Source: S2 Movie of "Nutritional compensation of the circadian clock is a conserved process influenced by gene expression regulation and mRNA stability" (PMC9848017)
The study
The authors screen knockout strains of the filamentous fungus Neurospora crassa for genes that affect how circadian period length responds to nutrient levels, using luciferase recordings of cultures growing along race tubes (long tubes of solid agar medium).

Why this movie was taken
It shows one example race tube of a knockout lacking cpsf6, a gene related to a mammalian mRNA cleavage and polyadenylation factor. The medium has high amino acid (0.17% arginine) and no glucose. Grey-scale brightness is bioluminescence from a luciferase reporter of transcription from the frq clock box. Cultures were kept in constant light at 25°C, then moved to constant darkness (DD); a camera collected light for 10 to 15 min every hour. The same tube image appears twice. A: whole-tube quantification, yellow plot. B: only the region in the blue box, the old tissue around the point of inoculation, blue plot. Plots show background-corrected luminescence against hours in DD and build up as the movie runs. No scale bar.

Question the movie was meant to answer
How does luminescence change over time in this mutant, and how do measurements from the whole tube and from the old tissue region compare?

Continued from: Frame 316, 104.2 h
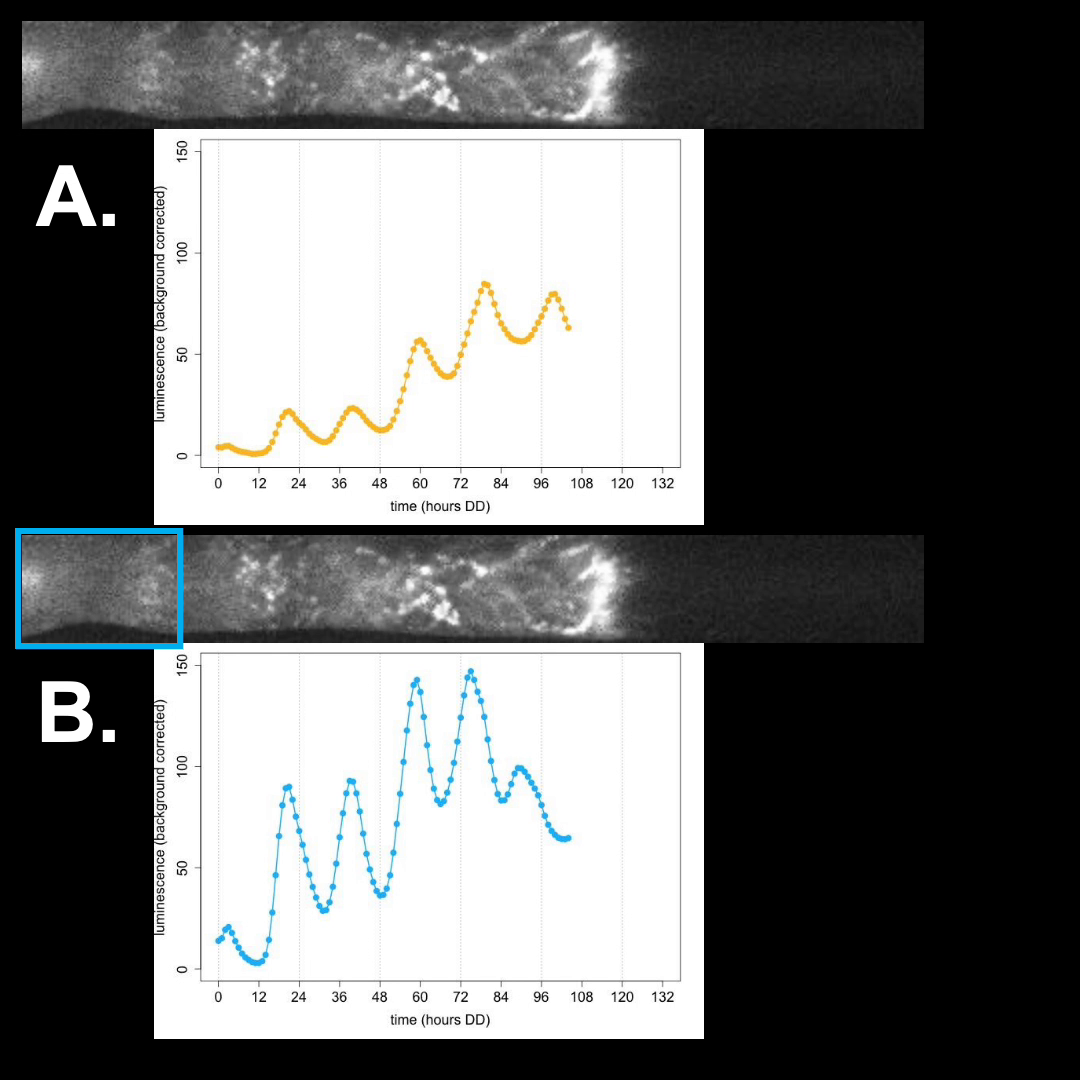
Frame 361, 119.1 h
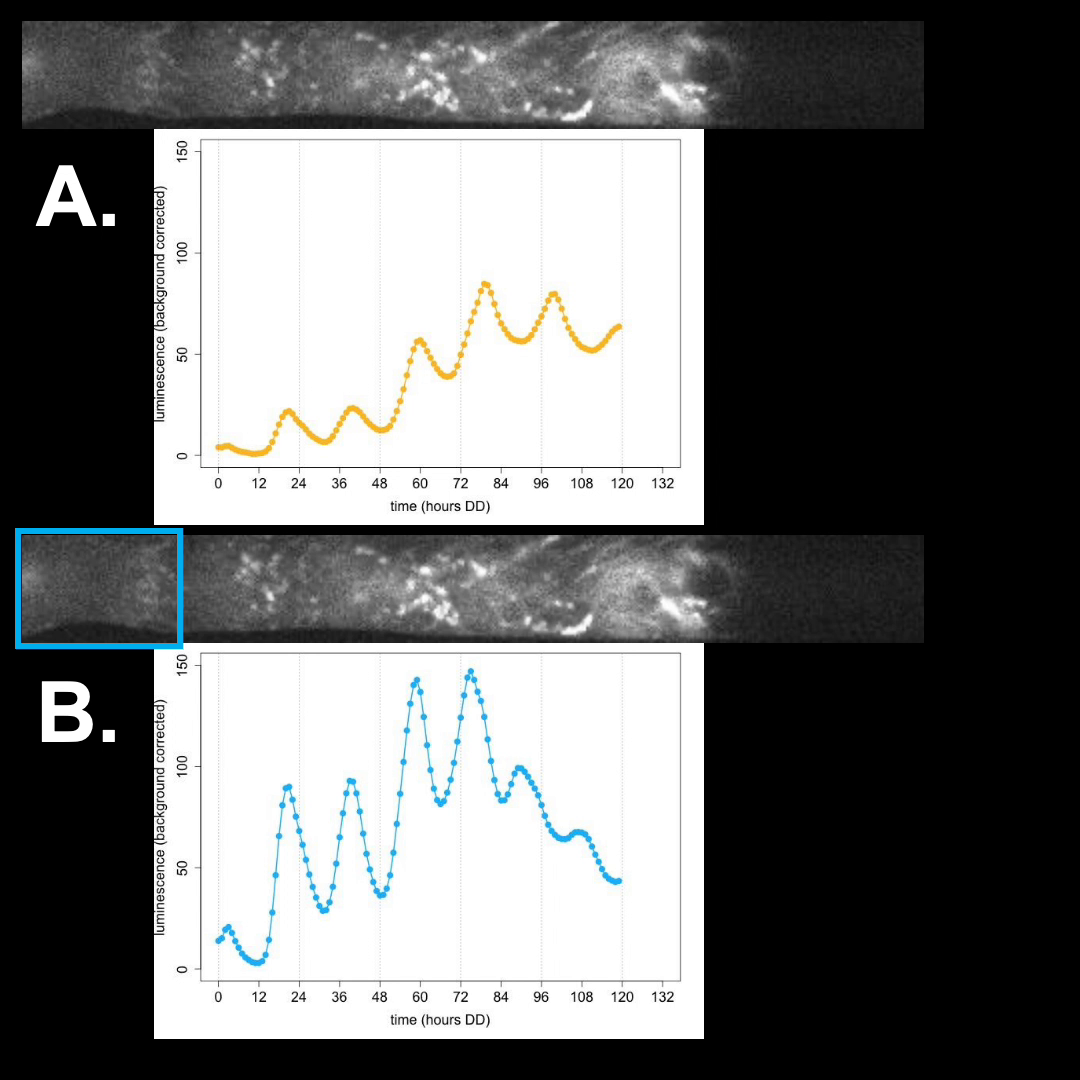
The two regions are again nearly opposite in phase: the oldest hyphae complete a faint sixth activation and return to repression, while younger hyphae pass their trough and reactivate. Old-tissue light rises only from about 64 to 67-68 near 107 h, then falls to 43. FRQ feedback probably still cycles there, but fading output and mixed phases nearly hide it. Cell ageing or depletion of nutrients or luciferin could explain the decline; the still-bright front argues against tube-wide failure of the reporter.

Whole-tube light bottoms near 52 at about 111 h and climbs to 64. Its crests have averaged nearly 20 h apart, against roughly 17 h in old tissue, so the region measured changes the apparent period. The falling baseline pulls late old-tissue peaks earlier, but it would push troughs later, and troughs too have averaged about 17 h apart, so the shorter interval there is probably real.

The fourth dense band fades to residual clumps as the front grows past, and a fifth set of strands appears from about 114 h, roughly 20 h after the fourth. This strengthens the case for rhythmic dense or aerial growth.

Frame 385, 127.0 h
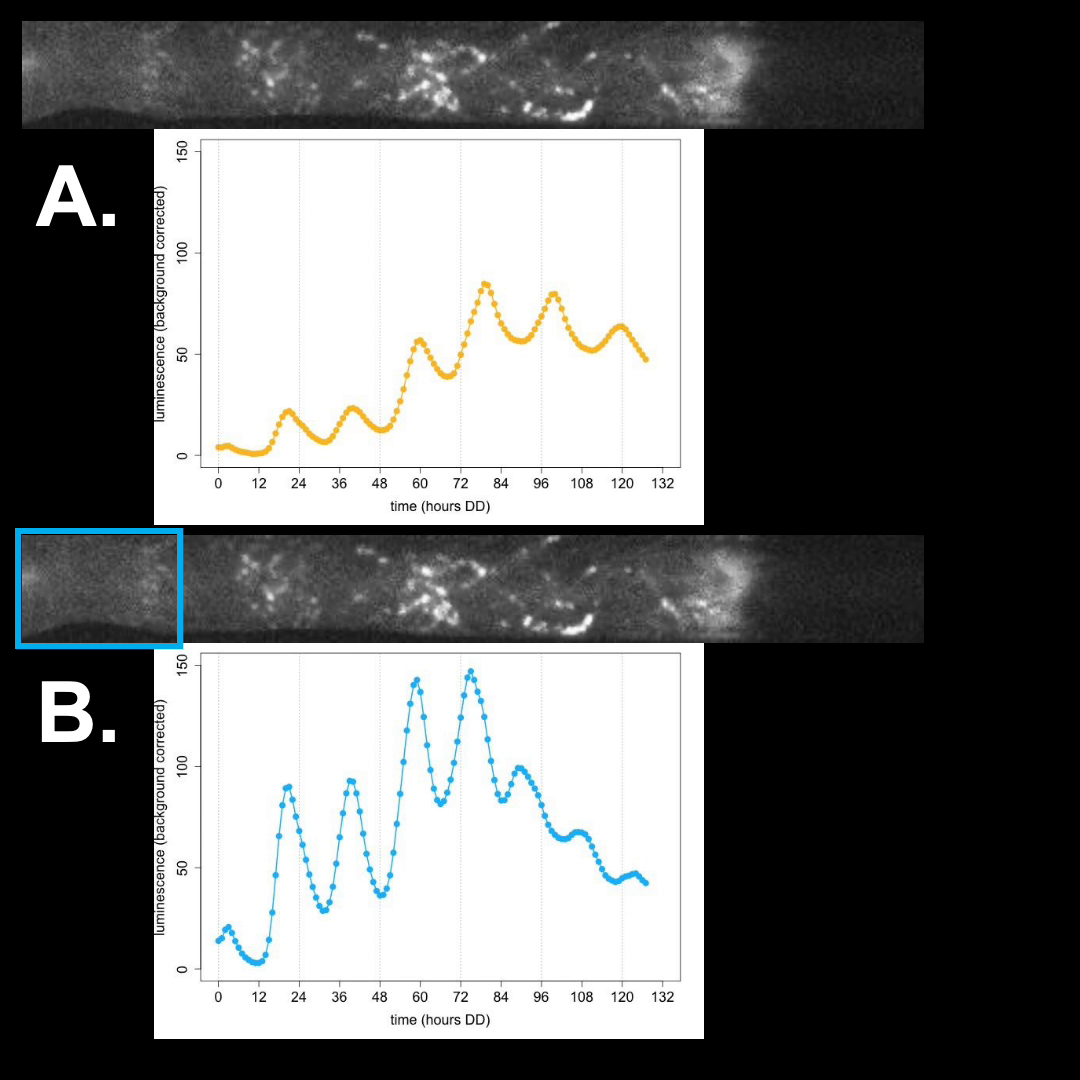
The mutant's youngest mycelium turns to repression again, while the oldest hyphae manage a barely visible seventh activation. Whole-tube light crests near 64 at about 119-120 h, again roughly 20 h after the last crest, and falls to about 48. Old-tissue light climbs only from 43 near 118 h to 47 near 124 h, then slips to 42-43. The slow rise spans several hourly points, so residual cycling is more likely than noise, though its peak time is a weak phase marker.

The old tissue has now made seven peaks (averaging about 17 h apart) to the whole tube's six (about 20 h), so the two measurements imply different periods for one culture. Whole-tube crests have dropped from 85 to 80 to 64, and this time light from outside the box falls too, so waning output or phase cancellation now affects the wider colony.

The fifth set of strands fades to clumps behind the front. There, hyphae close around a round dark gap, probably uncolonised agar, and largely fill it, leaving a bright leading margin.

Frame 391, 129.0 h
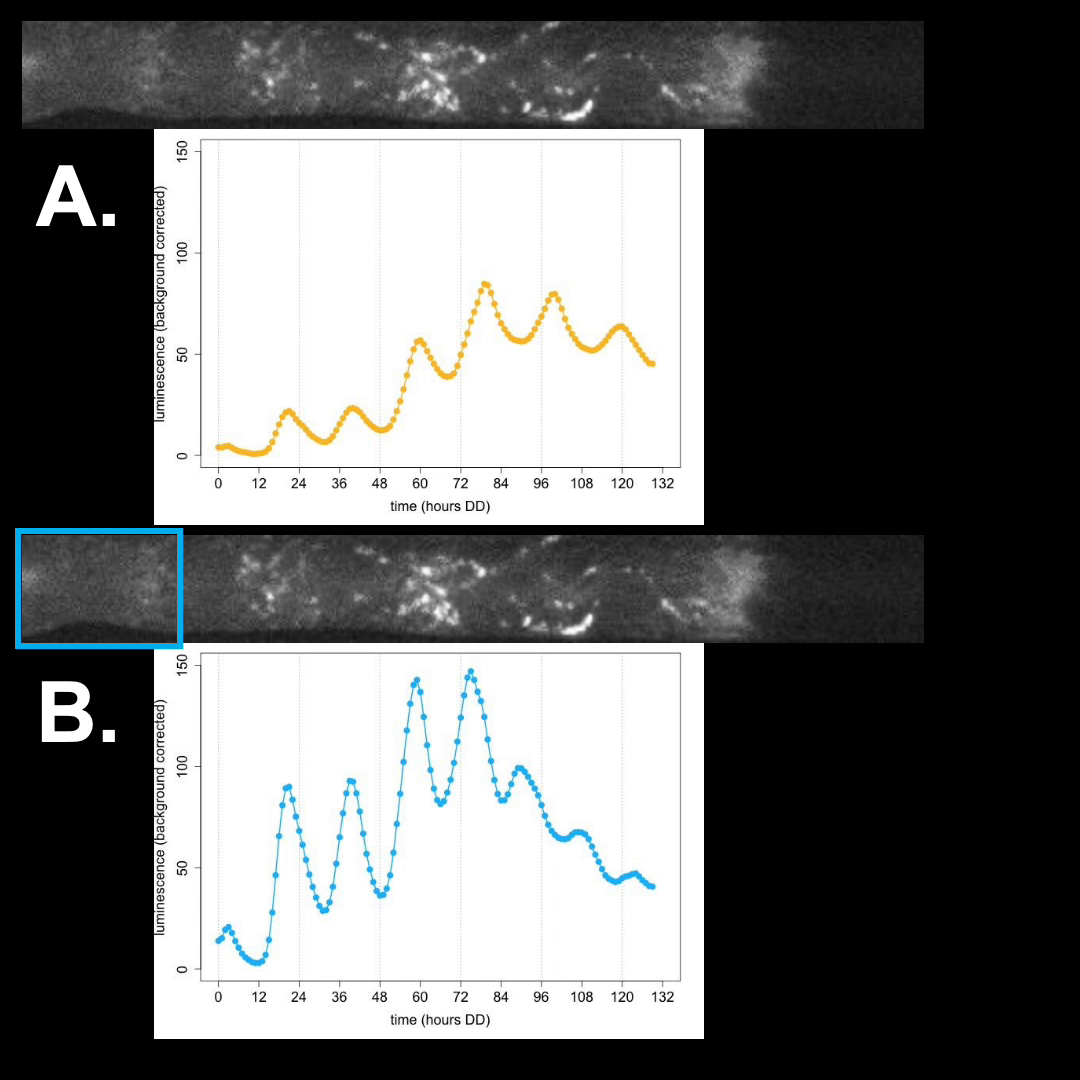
The repression phase is bottoming out across the mutant's mycelium. Whole-tube light slips only from about 47 to 45 and old-tissue light from 42 to about 40. The last hourly losses are among the smallest of this decline, as expected if the White Collar Complex is already held down and remaining reporter mRNA and luciferase are decaying. Neither trace has turned, so a new activation is not yet shown.

The youngest hyphae now join in: the bright leading margin dims to a diffuse glow while the front still creeps forward. Repression there is therefore a better explanation than arrested growth, though waning output could contribute. The older clumps still stand out from their surroundings, again favouring local density.

Overall, the clock keeps cycling without *cpsf6*, but at different local rates: old tissue shows faster cycles (about 17 h) that damp strongly, while already colonised tissue well outside the box repeats about every 19-20 h, like the whole tube. The whole-tube period is therefore mainly that of younger hyphae and not simply an effect of new growth. Whether age, nutrients or the missing gene speeds the old tissue cannot be settled from one tube.

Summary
White Collar Complex activates the *frq* clock box, and FRQ then represses it; luciferase reports this promoter output, scaled by biomass. Without *cpsf6*, on arginine without glucose, the mycelium still cycled through 129 h of darkness. After transfer, old-tissue light fell to about 3 by 11-12 h, then peaked near 20, 39, 59 and 75 h, the last two at about 143-147. Later peaks near 90, 107 and 124 h shrank to slight bumps on a falling baseline.

Meanwhile hyphae colonised the tube, leaving the box from about 40 h. Younger hyphae brightened and dimmed progressively later than the inoculum, and by 79 h the two regions moved in opposite directions. Whole-tube light peaked near 21, 40, 60, 79, 100 and 120 h, highest (about 85) at 79 h. The front left bright strands at roughly 36, 55, 74, 93 and 114 h. By 129 h both traces were low and still edging down. FRQ feedback is the known explanation for these swings; its protein was not imaged.

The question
The movie clearly answers the descriptive question for this tube. Luminescence cycles in both measurements, and the first three peaks nearly coincide, as the 50.9 h frame shows for two. They separate by 79.1 h, when old tissue falls while the whole tube rises, and are opposed again at 96.9 h. The completed plots at 129.0 h show seven old-tissue peaks, averaging about 17 h apart and strongly damped, against six whole-tube peaks about 20 h apart and better sustained. The split is local: fixed tissue well outside the box also repeats every 19-20 h, and from about 79 h most of the tube's light comes from there, so the whole-tube trace mainly reports younger hyphae. In the study's wild-type tubes, old and younger tissue kept nearly the same period (about 22 h without nutrients, 20-21 h on glucose), but on media without arginine. Any effect of losing *cpsf6* therefore needs replicates and wild type on this medium.

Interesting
1. Old tissue cycles faster than younger tissue. Its peak intervals shorten from about 19 h to 14-18 h after 59 h, but its troughs stay about 17-18 h apart from 31 h until the last, weakest cycle, so a locally short period is fairly likely and a progressive speeding is not shown. Growth inside the box probably delayed the early peaks, and the falling baseline pulled late ones earlier. Ageing or local nutrient depletion may be the cause. Detrended kymographs of replicates and old mycelium moved to fresh medium would test this.

2. Strand sets arise at the front every 18-21 h and persist as clumps when their surroundings dim. Rhythmic dense growth is fairly likely, and the study's wild-type tube without nutrients also leaves evenly spaced, persistent bands, so this need not be a mutant trait. Conidial bands are possible but unproven. Infrared imaging, a conidiation reporter and a constitutive luciferase control would separate structure from promoter activity, and a *frq* null would test clock dependence.

3. Old-tissue rises shrink from about 65 (fourth) to 16 (fifth) and about 4 (sixth and seventh), while the front stays bright. Hyphae may desynchronise, lose promoter output or run short of luciferin locally; the cause is uncertain. Damping is also strong at the inoculum alone, so mixing of phases across the box is not the whole cause. Single-hypha imaging, added luciferin and *frq* RNA sampling would distinguish these.

